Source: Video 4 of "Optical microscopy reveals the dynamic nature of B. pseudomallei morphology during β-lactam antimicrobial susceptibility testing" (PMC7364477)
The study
The authors grow drug-resistant and drug-susceptible strains of this Gram-negative pathogen in broth with amoxicillin-clavulanic acid (AMC), ceftazidime or imipenem, below, at and above each strain's minimal inhibitory concentration (MIC), and follow cell shape and growth by live optical screening.

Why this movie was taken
From the file order, it should be strain 724644 (AMC-intermediate, MIC 16/8 µg/ml) in broth with 8/4 µg/ml AMC, half its MIC and the CLSI breakpoint for susceptibility; the file itself carries no strain or drug label. It is one of a set with no-drug and lower-dose movies. Single panel, unstained transmitted-light imaging in a microplate well at 35 °C on an oCelloScope; no fluorescent marker. Each image is a best-focus choice from a 10-image tilted z-stack. The printed clock (hh:mm) runs from 00:01 to 20:01. No scale bar is visible in the frames provided.

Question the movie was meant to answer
Do the shape, length and number of the bacteria change during about 20 h in this drug concentration, and if so, how and when?

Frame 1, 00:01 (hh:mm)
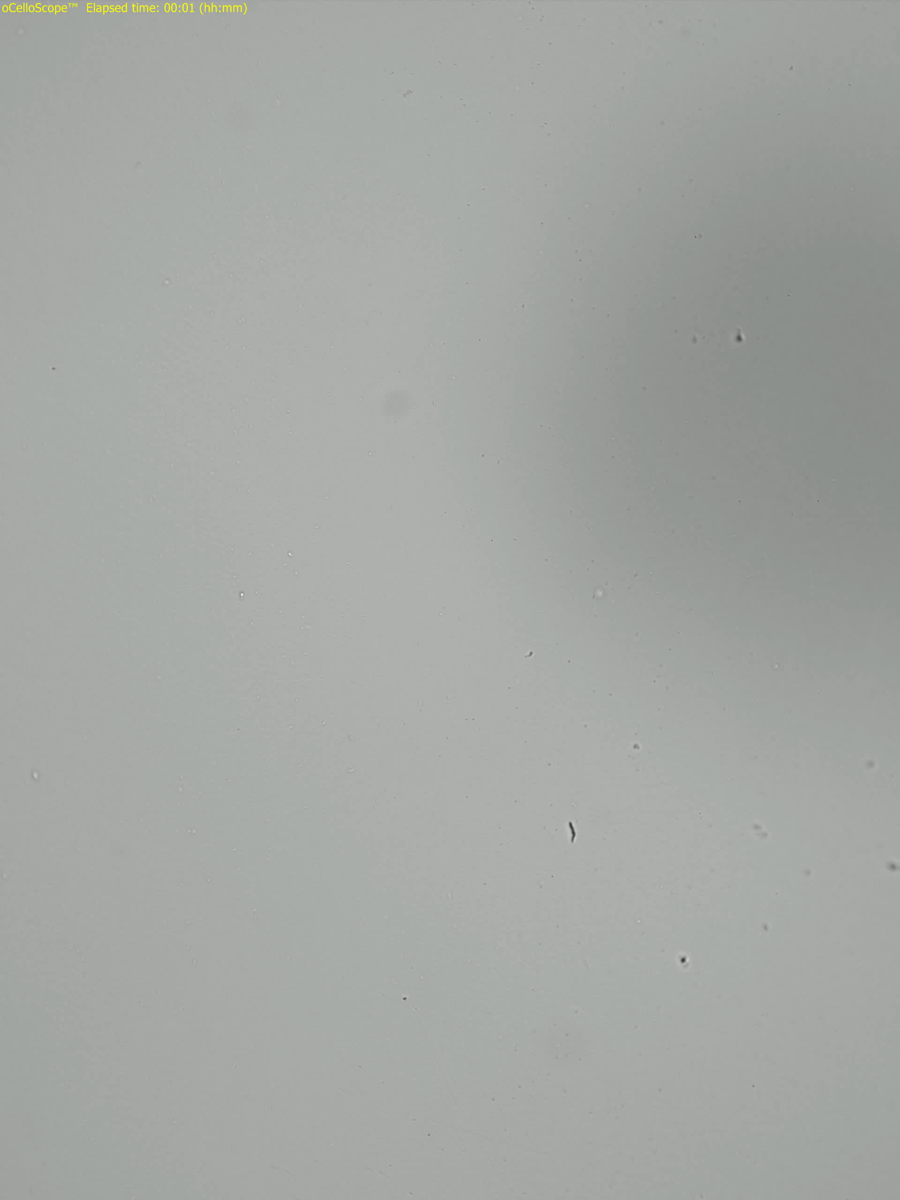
Burkholderia pseudomallei is a short Gram-negative rod that grows by inserting new peptidoglycan into its side wall, then divides by building a septum. Penicillin-binding proteins (PBPs) cross-link that wall. In other Gram-negative rods, blocking the septal enzyme PBP3 lets cells elongate without dividing, blocking PBP2 rounds them, and blocking the PBP1 group tends to lyse them. Amoxicillin acylates PBPs in the periplasm. This species normally defends itself with the β-lactamase PenA, which clavulanate inhibits, so the outcome depends on how much active drug survives to reach each PBP. At the presumed half-MIC dose, the population should eventually grow, and the experiment asks whether division, elongation and wall integrity are affected equally on the way.

At one minute, the inoculum is sparse and the drug has had almost no time to act. The likely bacteria are tiny, well-separated specks, clearest in the close-up, with no filaments, chains, swollen cells or microcolonies among them. At this magnification each rod is barely resolved, so I cannot measure length or tell every cell from particulate matter; the few larger, dark, angular bodies are probably debris. This is the baseline: any long thread or crowding that appears later must come from growth in the drug.

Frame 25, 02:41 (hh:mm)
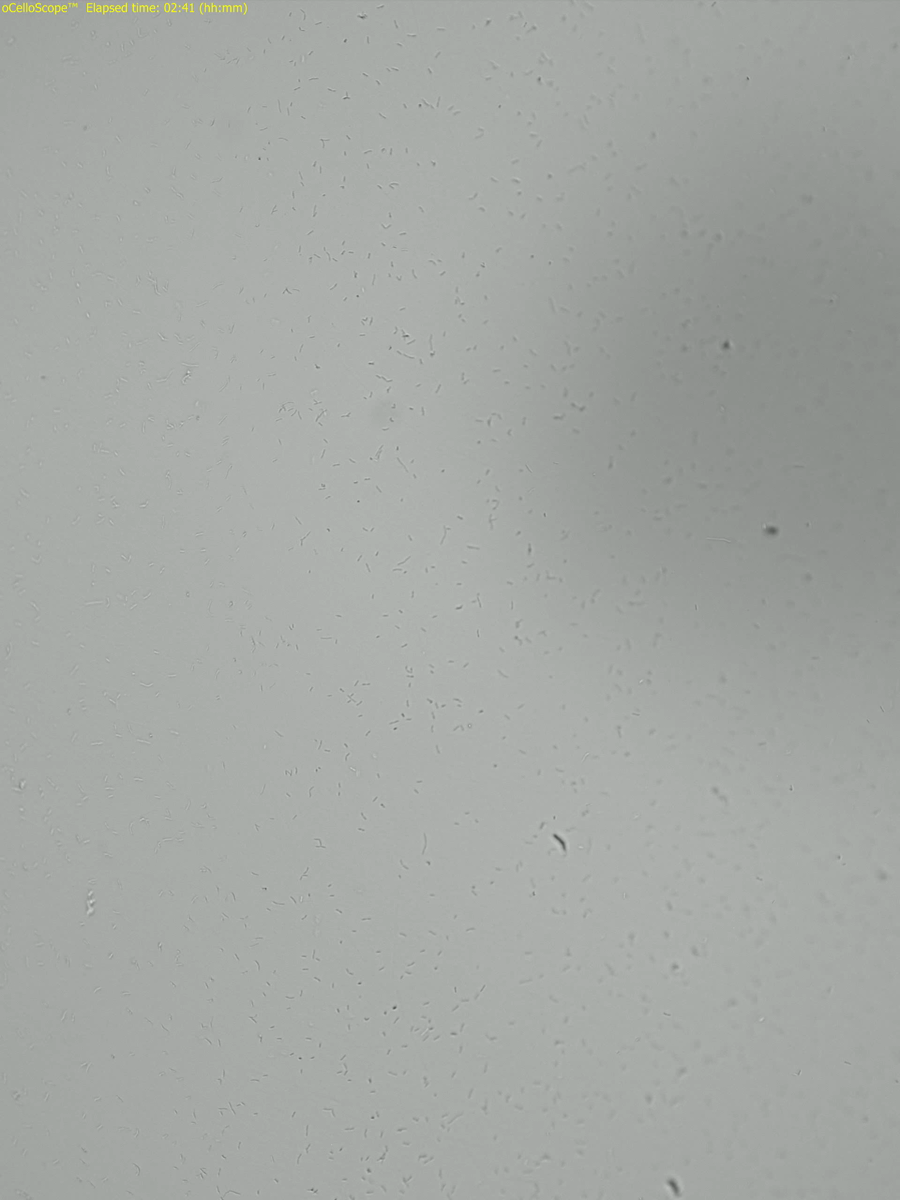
The bacteria are growing through the drug, and they are building side wall. Specks have become clear short rods, some bent or joined at an angle, and a few reach roughly two or three times the length of their neighbours. Number and length change at different times. In the first 80 min the countable specks rise about fivefold, more than doubling in the first 20 min, yet they stay equally short; that is too fast for division and fits cells settling into focus during lag. From about 02:00 the cells lengthen: by 02:41 the typical outline is about twice as long as at 01:40, while the count has risen by only about half. Better focus could exaggerate the change, although the debris looks about as sharp as before.

Elongation enzymes therefore seem to keep working. The longer rods may be cells whose septation is slowed by partial PBP3 inhibition, but ordinary exit from lag or unseparated daughter pairs would look similar at this resolution, so the no-drug movie is needed to decide. I see no obvious round, bulging cells, so nothing yet points to PBP2 block or wall failure.

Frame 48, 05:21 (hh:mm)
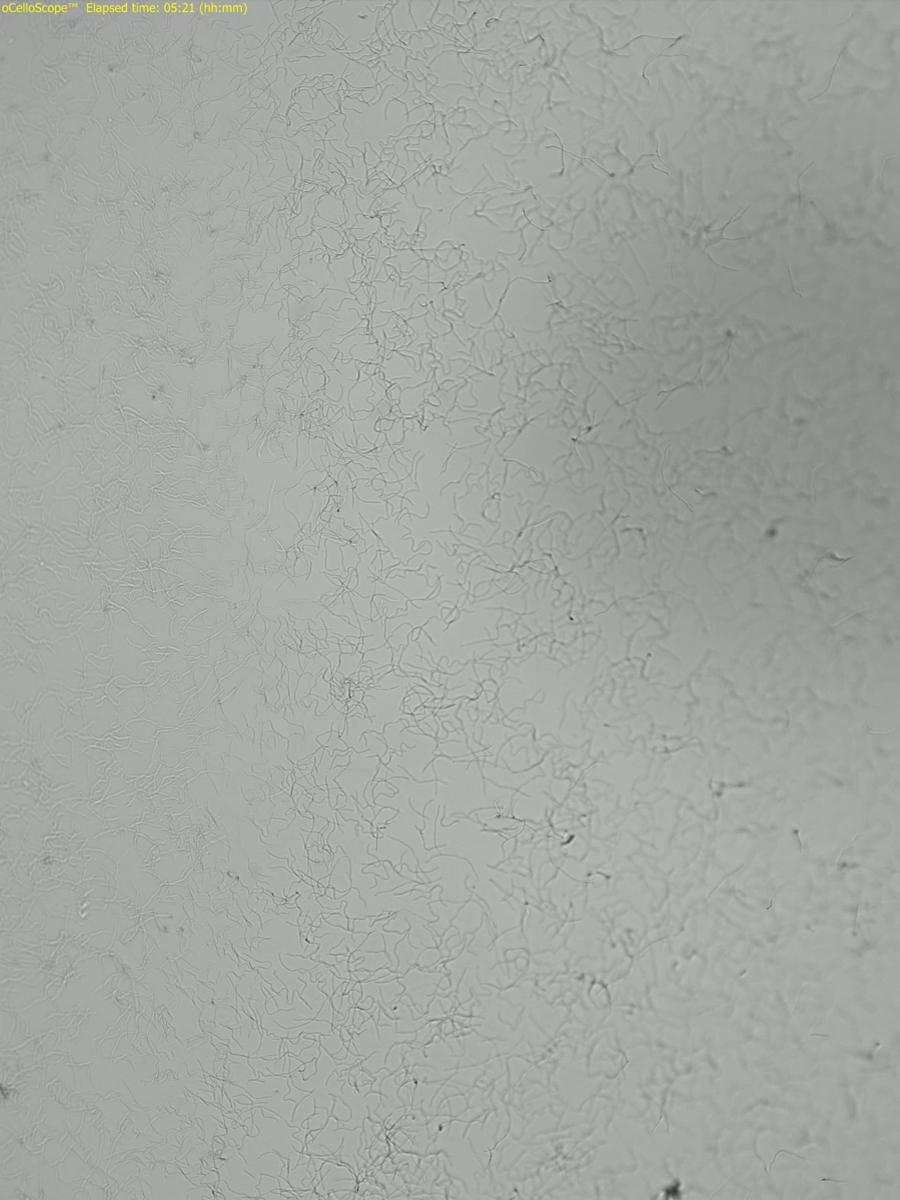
The bacteria are now putting their growth into length with little sign of division: nearly every short rod has become a long, curving filament, and neighbours cross into a loose mesh. Proportional lengthening is already fast before 04:00: between 02:41 and 04:01 the typical outline about trebles and the summed outline length rises more than fourfold, while the number of separate outlines rises by less than a fifth. That fits side-wall insertion along the whole cell, where a longer filament adds more wall per minute. By about 05:00 the filaments cross so often that single lengths can no longer be followed.

This makes lag exit or simple daughter pairs an unlikely explanation for the earlier long rods. Amoxicillin is probably inhibiting septation through the PBP3-type enzyme, while elongation synthases keep working. Unseparated chains remain possible because septa are not resolved; in this species, variants that lost a PBP3 grew as filaments that appeared to contain septa without dividing (PMC3712167). Small dark knots appear on some filaments late on. They may be crossings, trapped debris, stretches of filament seen end-on, or local bulges where the wall is weakening. The thicker-looking threads are out of focus, so they are not evidence of swelling, and I see no widespread lysis.

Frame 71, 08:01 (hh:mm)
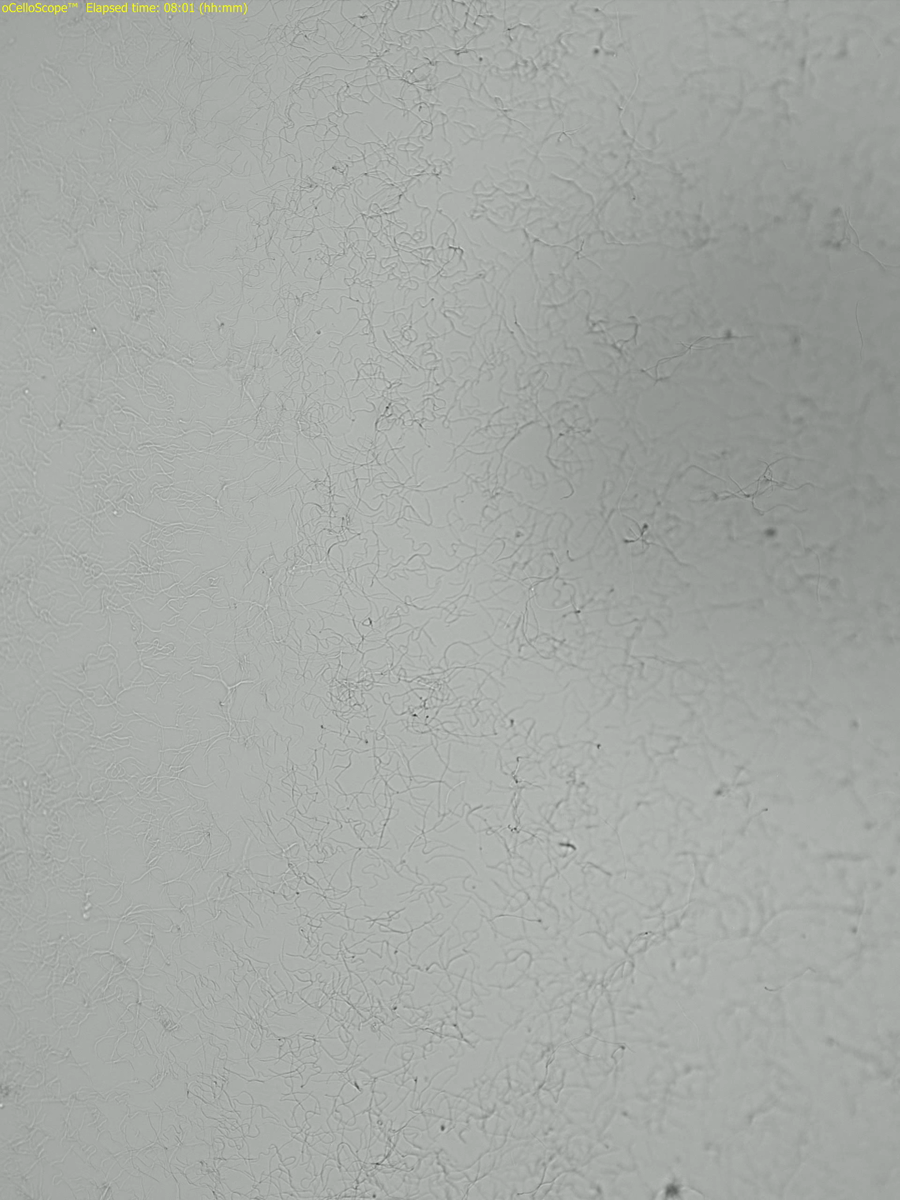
The filaments seem to be moving from rapid lengthening into a stall, still without producing short daughter cells. Until about 06:20 to 06:40 the mesh keeps changing, as filaments lengthen or shift and some gather into loose strands. After that, most of the larger loops and strands hold their places and little new length is obvious. With septation still blocked, the biomass remains tied up in long cells, so the presumed half-MIC dose has not yet allowed normal multiplication.

Many filaments are also fainter by 08:01, while small dark dots persist or appear along them. One guess is that amoxicillin is now overtaxing wall synthesis, so some filaments leak cytoplasm and lose refractive contrast, with the dots as collapsed or bulging sites. A focus change could also cause the fading, and I see no clear burst, so lysis is unproven. Renewed lengthening or short rods later would point to a pause, and fragmentation to death.

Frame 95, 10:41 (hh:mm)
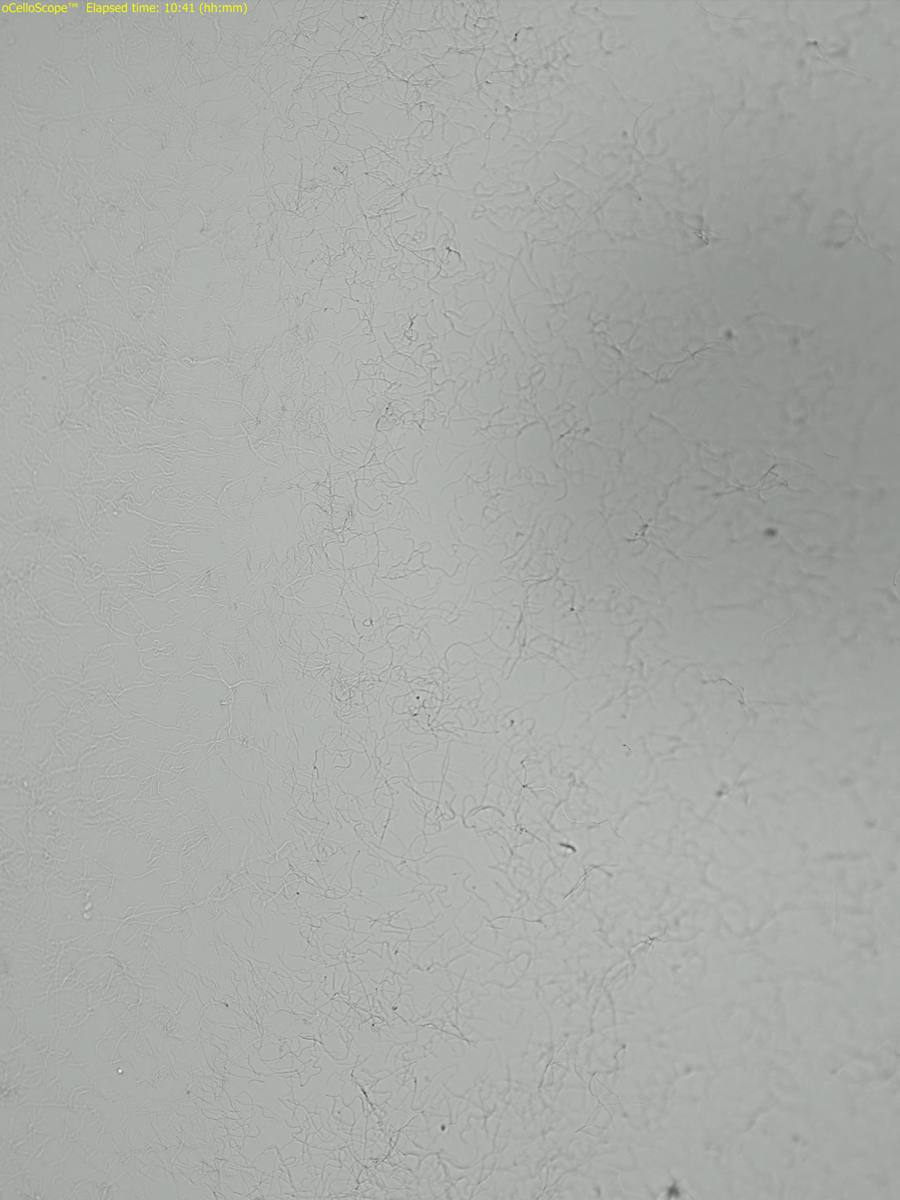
The filaments remain stalled: over these 2 h 40 min the mesh neither fills in nor breaks up, and no short daughter rods appear. Many loops and knots hold their places, so net wall growth has nearly stopped while the septation block persists. Local rearrangements, including a strand that comes into view by about 09:20 and then stays, are more likely drifting or settling of long cells than new growth.

Contrast drops a little further in many filaments, and the arms of one dark star-shaped knot become less distinct, while nearby debris stays about as sharp. That slightly favours real loss of cell density over a focus change, probably through slow leakage from damaged walls. Lysed filaments can persist as pale ghosts, so intact outlines do not prove viability. Equally, dormant survivors could still regrow if β-lactamase or spontaneous decay lowers the active amoxicillin. I see no burst, and the dark dots show no clear increase.

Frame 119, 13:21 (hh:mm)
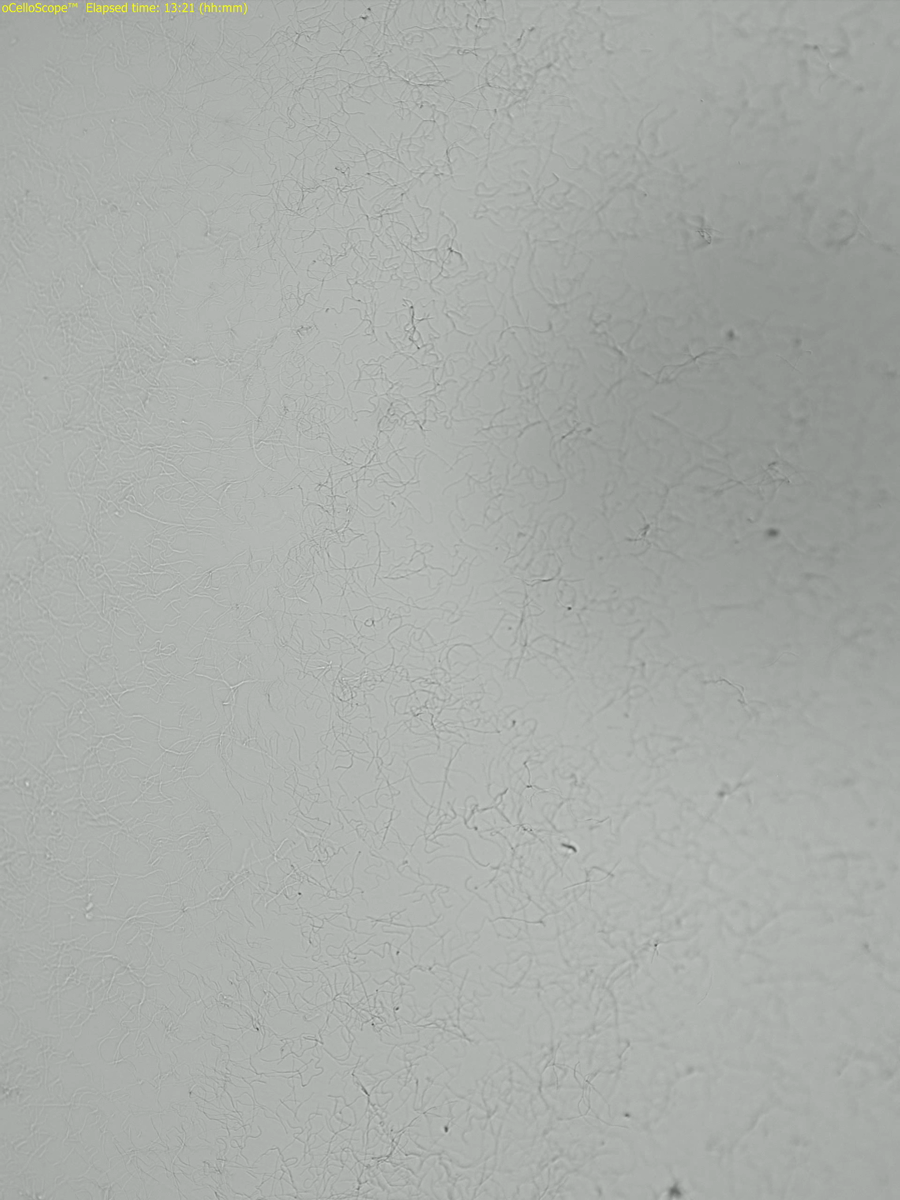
The filaments are still stalled as a population: most of the mesh keeps its layout for another 2 h 40 min, with no clear gain in length and no short daughter rods. Septation therefore shows no sign of recovering, and surviving β-lactamase has not visibly cleared enough amoxicillin to restart division.

The changes are local. The star-shaped knot gradually loses its radiating arms, leaving mainly a small tangle by 13:21, while the neighbouring debris remains distinct. Its filaments may be losing cytoplasm and turgor and then collapsing, but folding or drifting out of focus would look similar. Elsewhere a few tangles become darker or more gathered, and a pair of dark dots seen at 10:41 is no longer visible; these could be moving debris or bulges that failed, and I cannot see which. Most filaments do not fade much further, so any leakage is patchy or slow, rather than a wave of lysis. Some viable, arrested cells could still remain.

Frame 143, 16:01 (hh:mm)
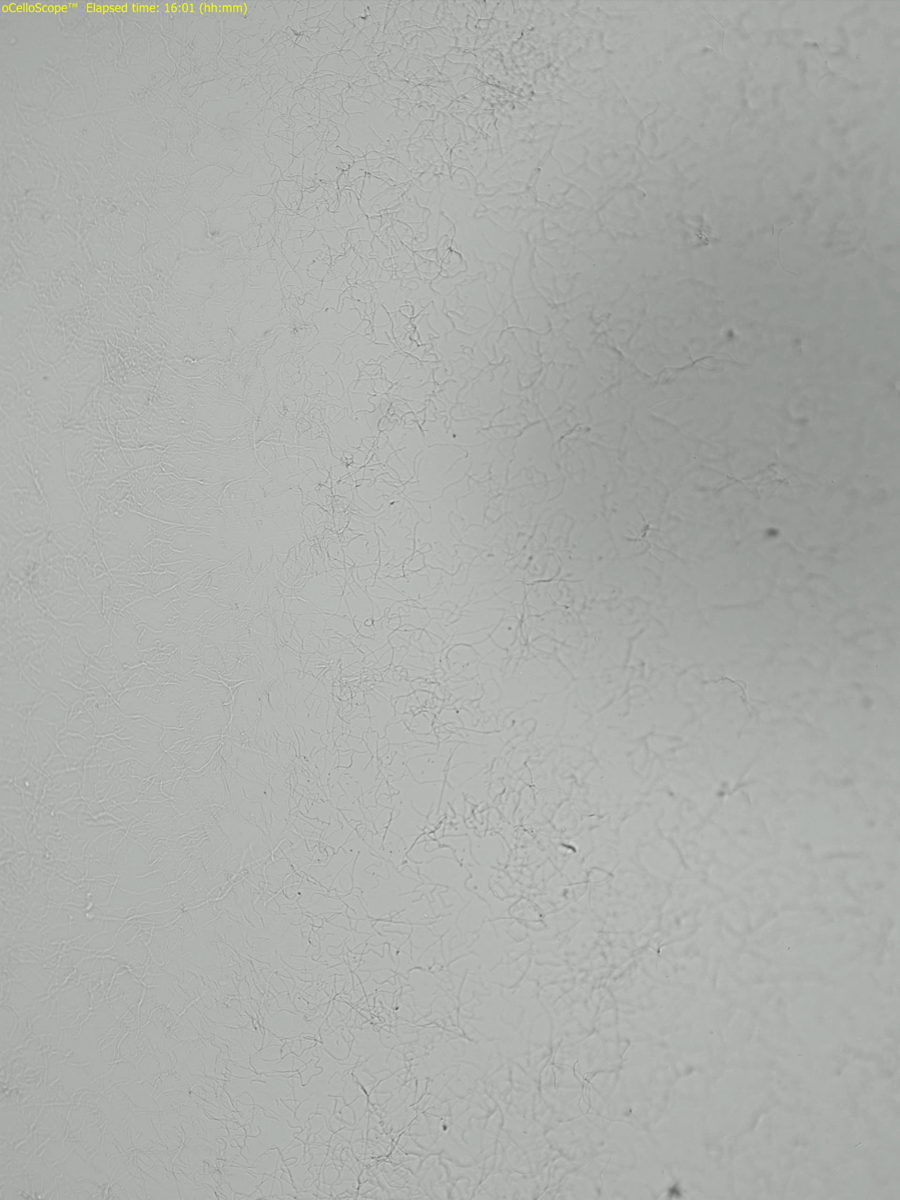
The stall is probably ending in a few places: small patches of the mesh become denser while most of the filament network holds its layout. The clearest patch emerges by about 14:40 and is a dense, finely crossed tangle by 16:01. A looser one fills in later, around the filaments near the dark angular debris. Gradual, patchy filling fits a few survivors resuming wall synthesis better than a well-wide recovery, which weakens the idea that the whole population was dying.

Active amoxicillin may have fallen, through residual β-lactamase or spontaneous decay, until those cells could grow again; a tolerant subpopulation is equally possible. Long filaments drifting together could also make dense patches, although the surrounding mesh and debris hardly move. The patches contain short-looking, kinked segments, but I cannot resolve septa or free short rods, so growth has probably resumed without proof that division has. Elsewhere, pale filaments persist, with no widespread lysis.

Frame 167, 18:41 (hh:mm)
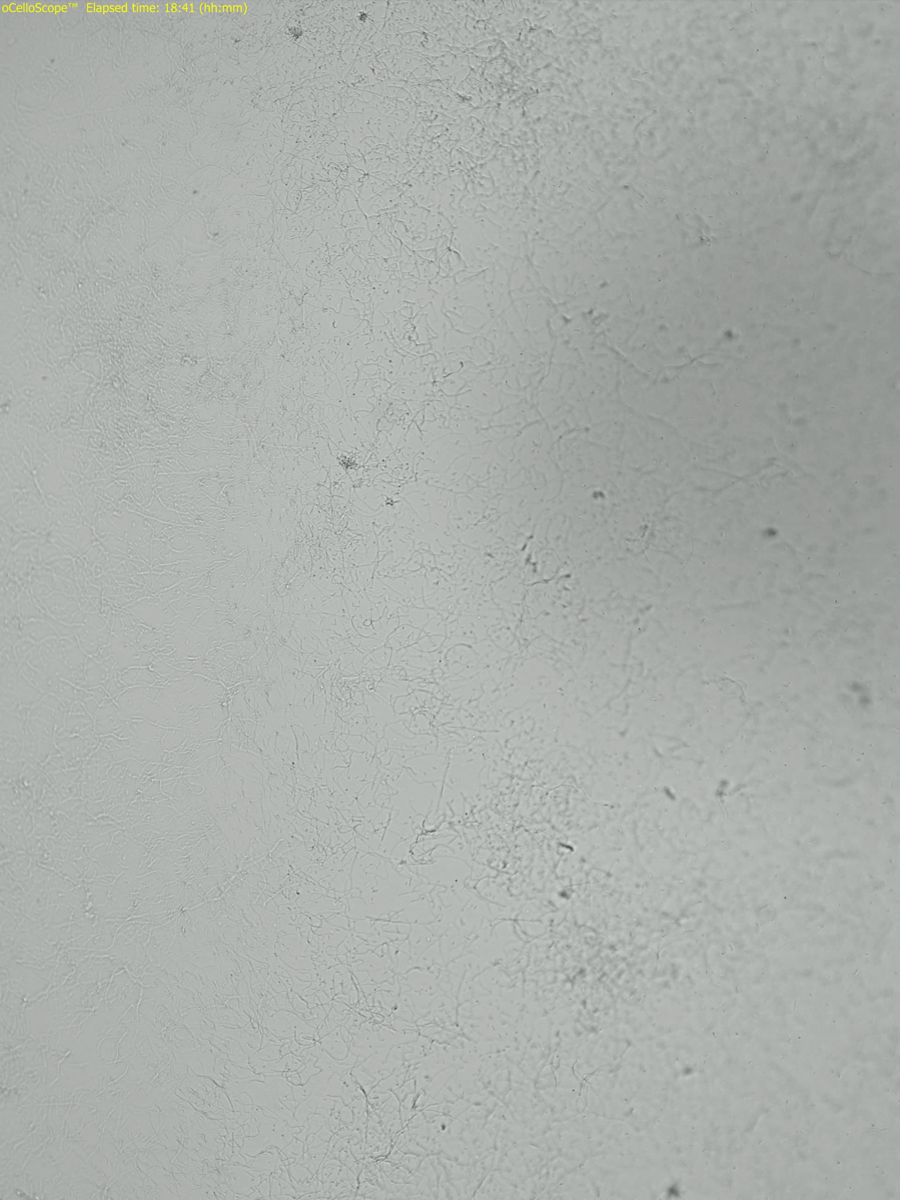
Regrowth is spreading from the surviving patches, and division has very probably resumed. The patch beside the angular debris fills in steadily, and from about 17:20 it becomes granular and extends into a second, darker focus by 18:41. The tangle noted at 16:01 also broadens. This continued local gain supports renewed wall synthesis over drifting filaments.

The sharpest evidence is a small curled knot among the old filaments: it stays at one site, roughly doubles its footprint between 16:01 and 18:41, and becomes a dense rosette edged with short segments. Another compact body appears by about 17:40 on previously bare ground and also enlarges. Outward growth from fixed sites is what microcolonies do, and it is hard to explain by collapsing filaments.

Between the old filaments, separate short outlines increase by nearly half, and specks in the open spaces change position between successive images, so many appear to be free. That fits survivors releasing short rods as active amoxicillin falls; lysis fragments could add to the specks but would not enlarge the rosettes. Septa remain unresolved. Much of the old mesh stays in place, pale and apparently arrested, so recovery is still uneven.

